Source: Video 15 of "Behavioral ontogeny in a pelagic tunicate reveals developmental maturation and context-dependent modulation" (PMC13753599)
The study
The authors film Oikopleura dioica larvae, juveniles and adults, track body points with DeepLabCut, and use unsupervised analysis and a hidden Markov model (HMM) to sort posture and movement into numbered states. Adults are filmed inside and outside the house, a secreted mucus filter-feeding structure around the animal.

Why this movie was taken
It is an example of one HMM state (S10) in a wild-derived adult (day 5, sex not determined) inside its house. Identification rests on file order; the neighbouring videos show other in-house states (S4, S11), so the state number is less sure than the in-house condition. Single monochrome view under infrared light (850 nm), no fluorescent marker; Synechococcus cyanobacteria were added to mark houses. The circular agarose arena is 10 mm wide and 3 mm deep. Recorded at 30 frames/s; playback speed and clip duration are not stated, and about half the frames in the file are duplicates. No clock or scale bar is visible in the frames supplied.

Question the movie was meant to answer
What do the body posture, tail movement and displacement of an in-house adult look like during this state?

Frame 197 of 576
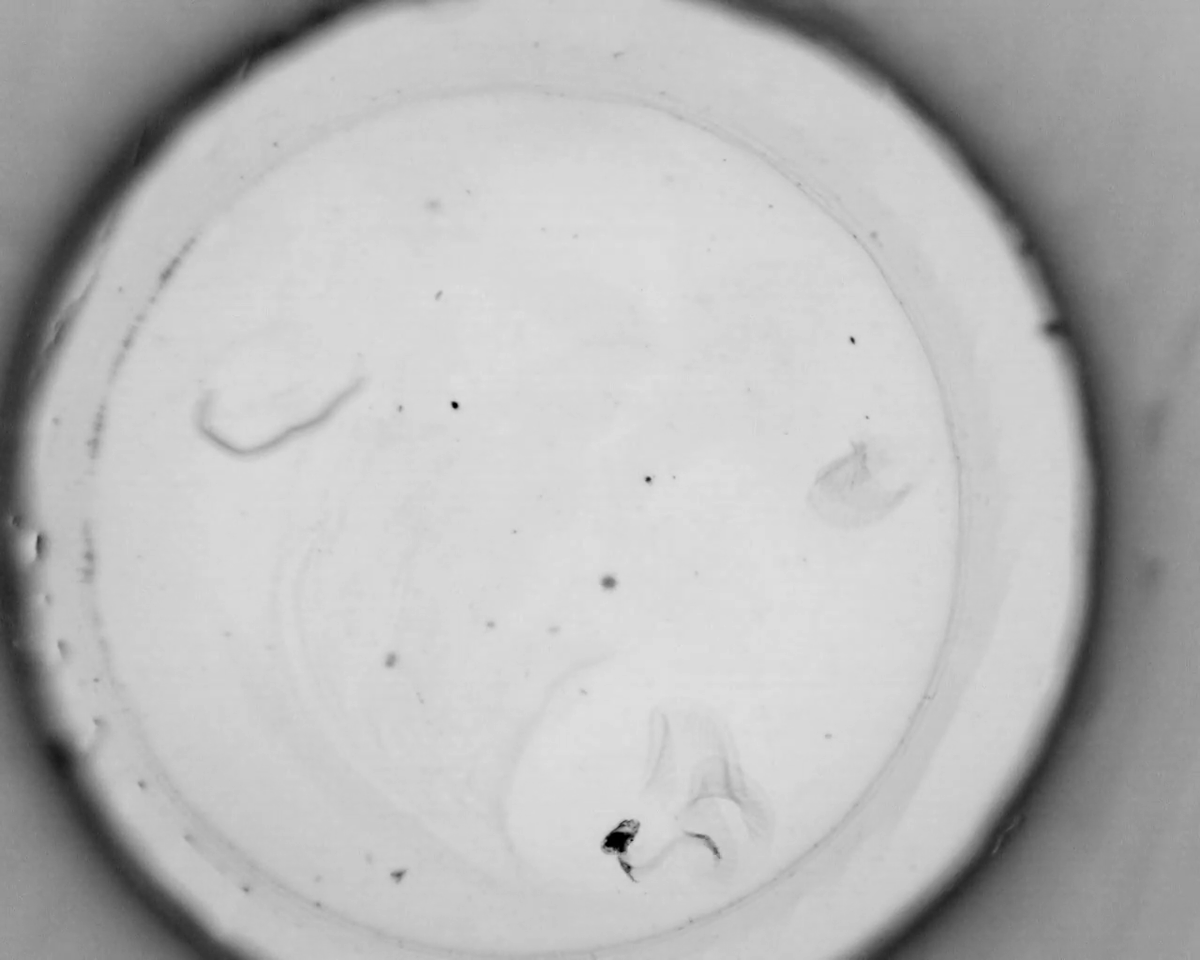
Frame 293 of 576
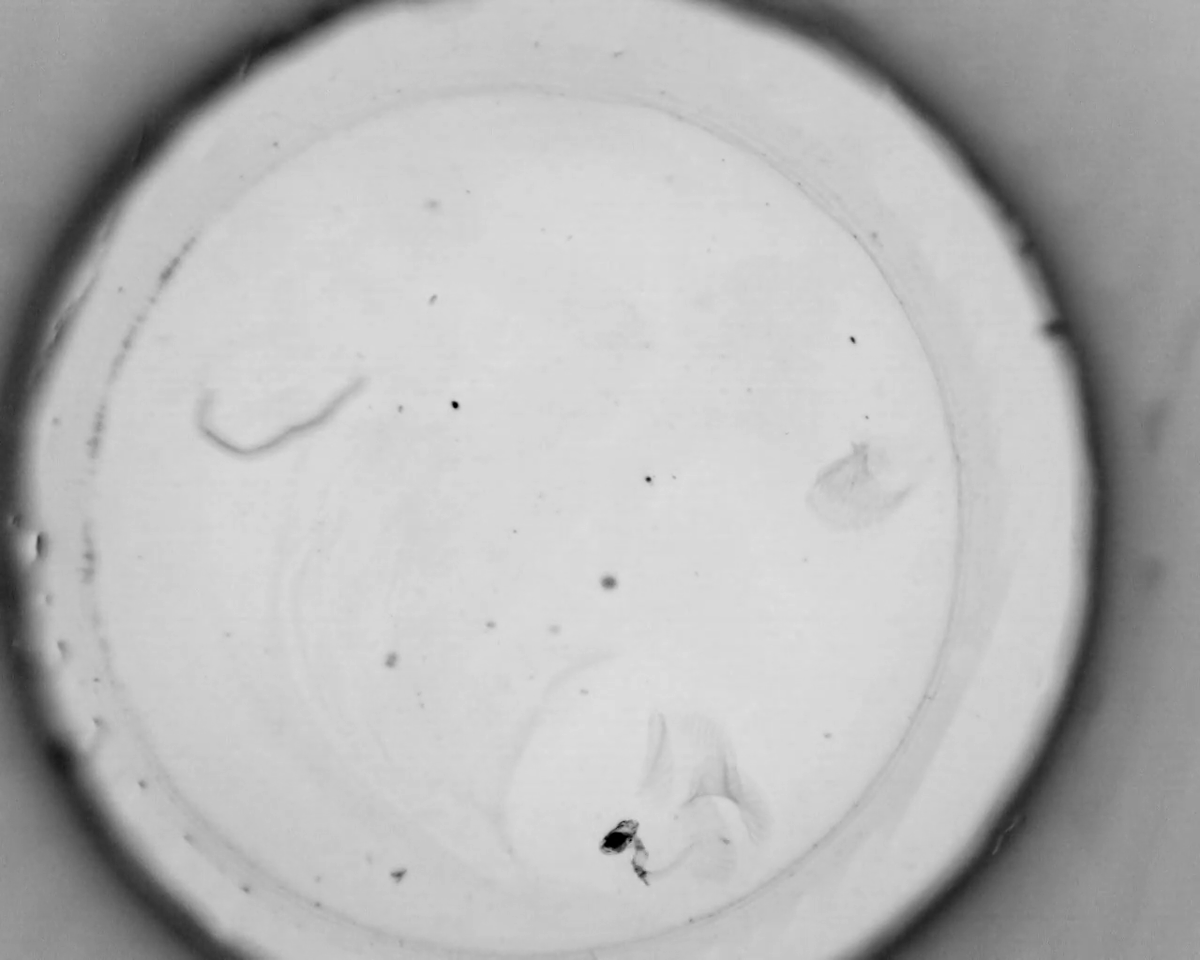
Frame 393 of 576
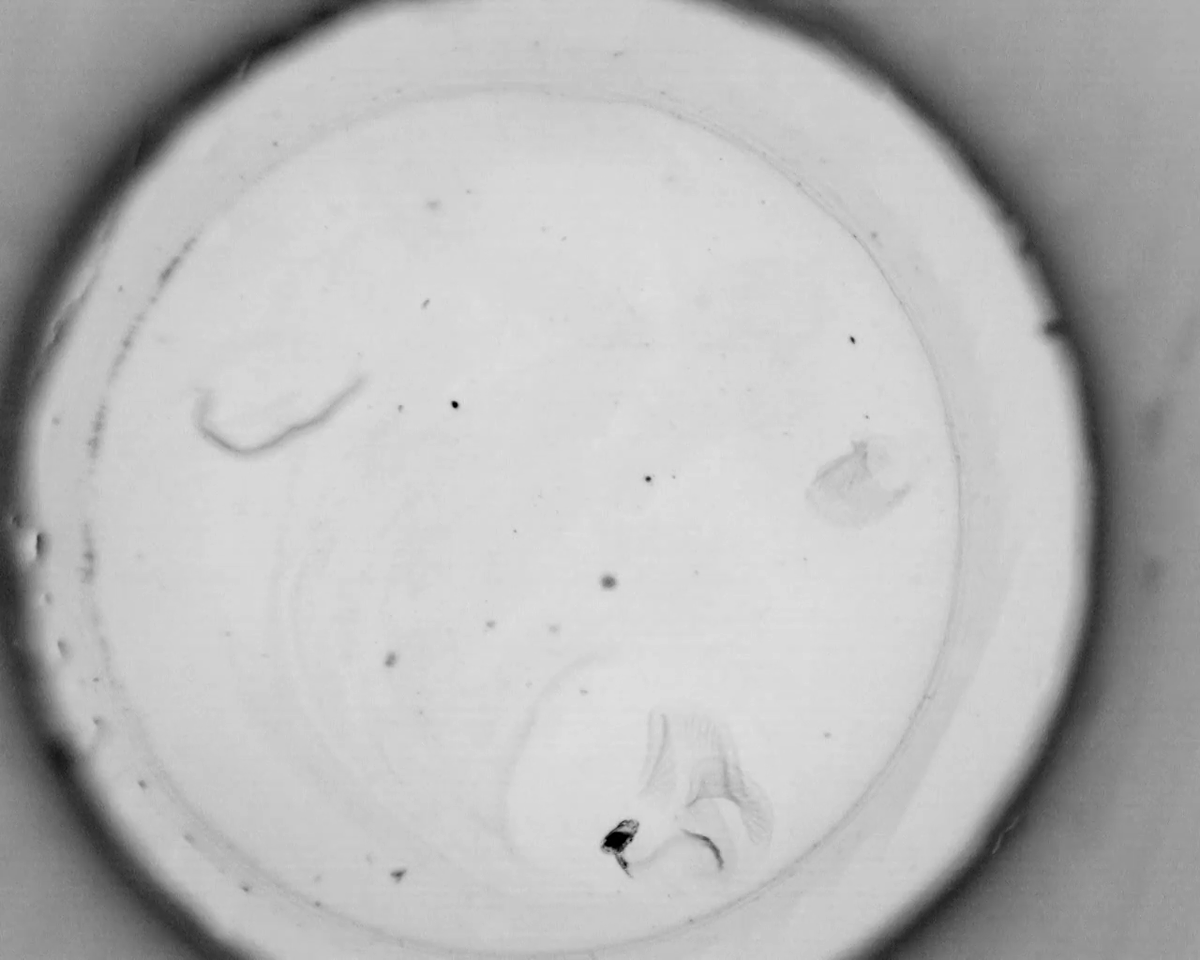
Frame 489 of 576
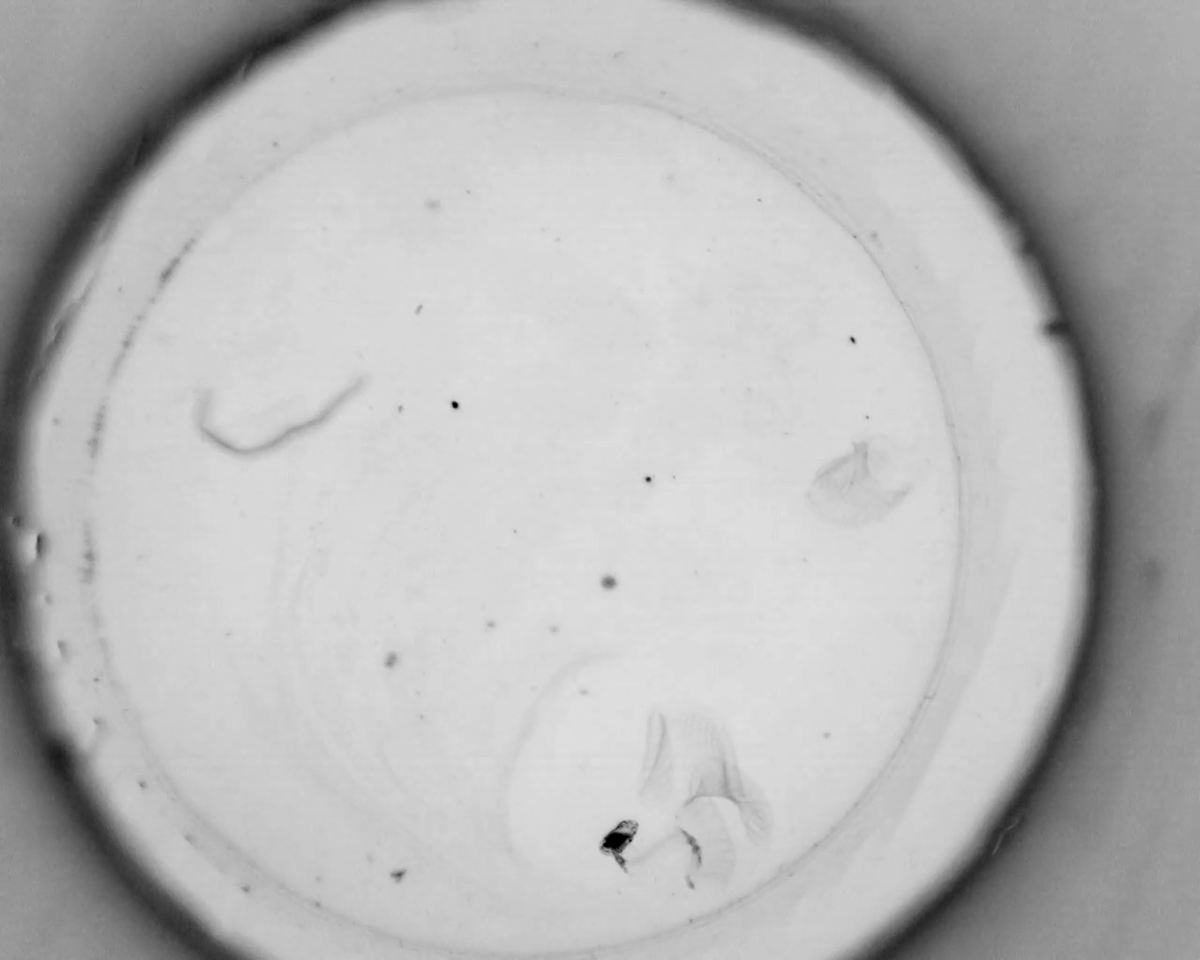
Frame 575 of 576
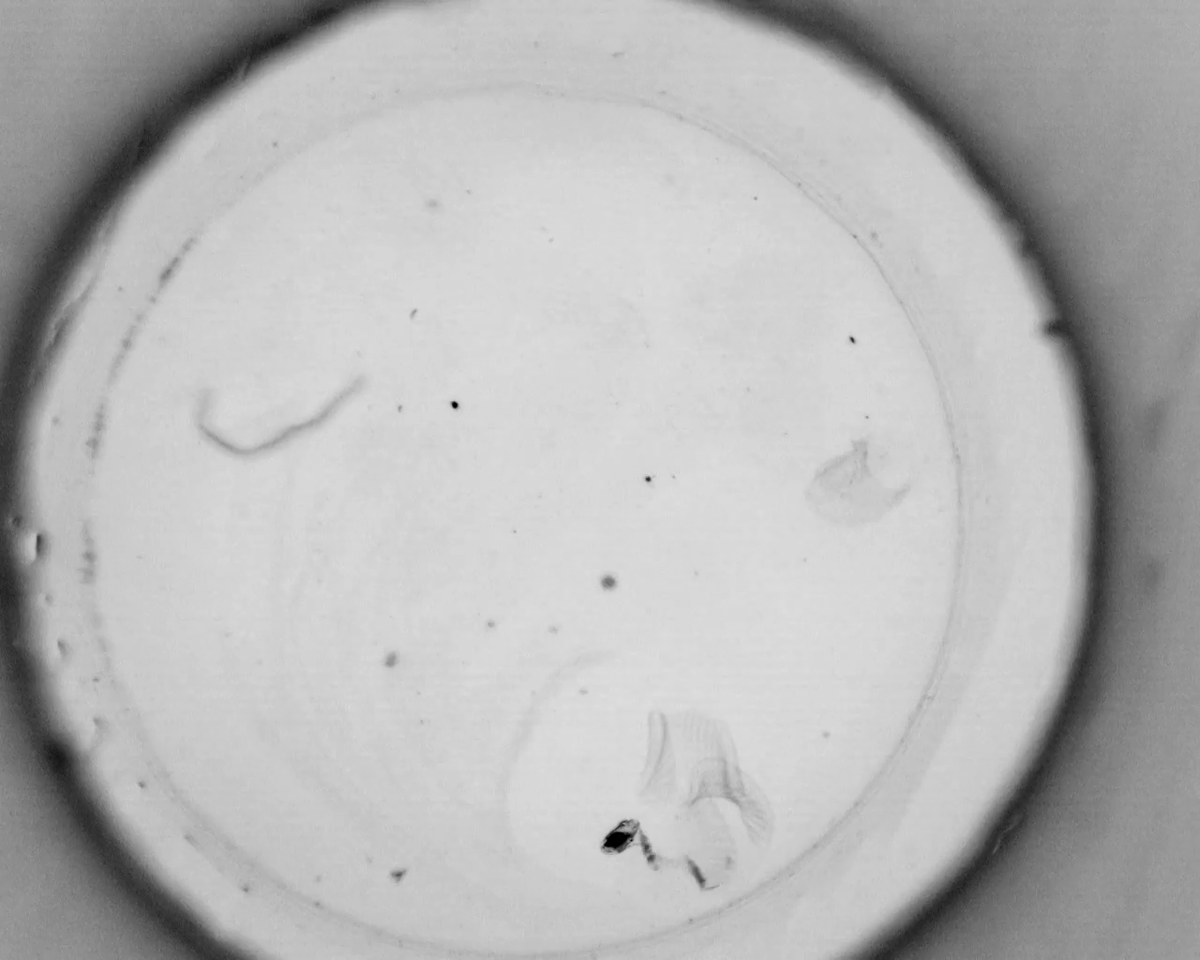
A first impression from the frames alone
A tiny dark body appears at the same spot next to the trunk after both tail arrests. Frames: the close-ups at 230 and 525, each about ten frames after an arrest ended and while the folds are still slack, show a small dark dot just off the trunk. It is in nearly the same place both times, and I do not see it there in the other sampled close-ups, including 214 and 246, or 509 and 542. Inference: the trunk may expel a particle (rejected food or a small faecal fragment) when flow falters, or slackening may bring a fixed house structure or trunk edge into view. The notes do not mention it. Its recurrence after two independent arrests argues against chance debris, but it is very small and rests on two sampled frames.

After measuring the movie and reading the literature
Spot sharpens when the filter house slackens
In one small sea animal, both times the tail fully stopped beating (2 of 2) a faint smudge beside the body sharpened into a dark dot as its mucus filter house slackened and then blurred back in place, so it is probably a fixed mark on that house and not something the animal spat out.

An Oikopleura in its house pumps water with its tail, and pumping keeps the house inflated. The first reader saw a tiny dark dot beside the trunk after two tail arrests and suggested either an expelled particle or a house part brought into view by slackening.

The limits come first. This is one animal and two events. None of three other in-house movies repeats it: the same measure gives +12.7 here, +0.5 in mmc22 and -0.1 in mmc12, and mmc24 has a persistent dot on the corresponding side that does not change in a long arrest. Views and sampling differ, but nothing here supports a general feature of houses. Depth cannot be measured in this single view.

The dot itself is real. It stands well above background in just two runs of 20 frames, 216-235 and 515-534, at the same position to within about 2 px, at 2 of 2 full arrests. The timing needs a correction: it appears during each arrest, within a few frames of the tail stopping, and goes about 15 frames after beating resumes.

It is very unlikely to be a particle being thrown out. It drifts about 2 px and comes back, with no path from the trunk. Averaged frames show a broad, faint smudge at that place before and after, which condenses and then spreads again. Three nearby dots do not change, so camera focus and lighting did not change.

The dot goes with slackening of the house. The folds slacken in eleven lesser events, with little or no dot; the two full arrests are the largest. Against fold slack the dot shows hysteresis. The outer wall lags the folds, and dot onset and offset fall at similar wall displacement. Against this, two lesser events reached wall scores of 0.70 with only weak dots (4.1 and 5.6), so a single wall threshold does not fit unless slow drift is allowed for.

I infer, without having tested it, that a mark fixed to this house shifts in depth and comes into focus. A small opening or pucker is the main rival: summed darkness was roughly conserved in arrest 1 but not in arrest 2, so pure refocusing is not proved.

The paper's passages and supplementary figures S3-S5 and S7-S9 do not show it; main figures were not supplied. The nearest opened paper, PMC10688231, already reports that tail arrest depressurises the O. dioica house and that resumption refills it. What is left as new is the reversible sharpening of one spot, a small visible consequence of that process.

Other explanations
1. A pressure-dependent opening, valve or pucker that gathers when flow stops: about 14%. For: compact, reversible, switch-like; peak darkness rises 6-9 fold and inner summed darkness about 3-4 fold. Against: no opening resolved, no flow seen, not found in 3 other in-house movies.
2. Particle circulating in the house and parked at arrest: about 6%. For: arrest alters flow. Against: stays after beating resumes; smudge already there.
3. Compression, focus or illumination artefact: about 5%. For: compressed file, so the faint smudge may be smoothed. Against: 20-frame runs, control dots steady, largest static-region frame changes do not fall on onsets or offsets.
4. Particle expelled from the trunk: about 3%. For: timing near a flow stop. Against: no path from the trunk, appears and vanishes in place, same pixel twice, smudge there before the first arrest.
5. Arena-floor debris seen through the house: about 2%. For: arena dots are common. Against: it shifts 2 px out and back.

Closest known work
PMC10688231 (opened, passages), the nearest: in O. dioica, tail arrest with detachment from the attachment pads depressurises the house and reverses flow; filters relax and reinflate on resumption. Same: arrest, relaxation, refilling. Left as new: only the reversible sharpening of one spot, which the passages read do not describe.
PMC9617304 (opened, passages): Fritillaria deflates and reinflates its house regularly; Oikopleura is said to inflate its house once. Differs: other genus, no dot.
PMC3390340 and PMC3818322 (not opened; abstracts in searches only): house proteins and a feeding model. Older house-anatomy works were not available.

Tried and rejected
Expelled particle: tracked; stationary and reversible.
Dot as a simple read-out of filter-fold slack: hysteresis, and partial slackenings to fold score 0.84 give almost no dot.
Whole-scene refocus: trunk sharpness and other dots did not follow.
Compression keyframes: no match with onset or offset.
First mmc24 tracking started at a wrong place; redone in a check.
First cross-movie spot search picked up tail, trunk edge and folds (its top hit was trunk edge even in the main movie); replaced by the restricted box in a check.
A dark dot in mmc12 lies on the tail side and fades over thousands of frames; not a match.
Nearly identical consecutive frames were not found in this decode, so times in seconds are uncertain.

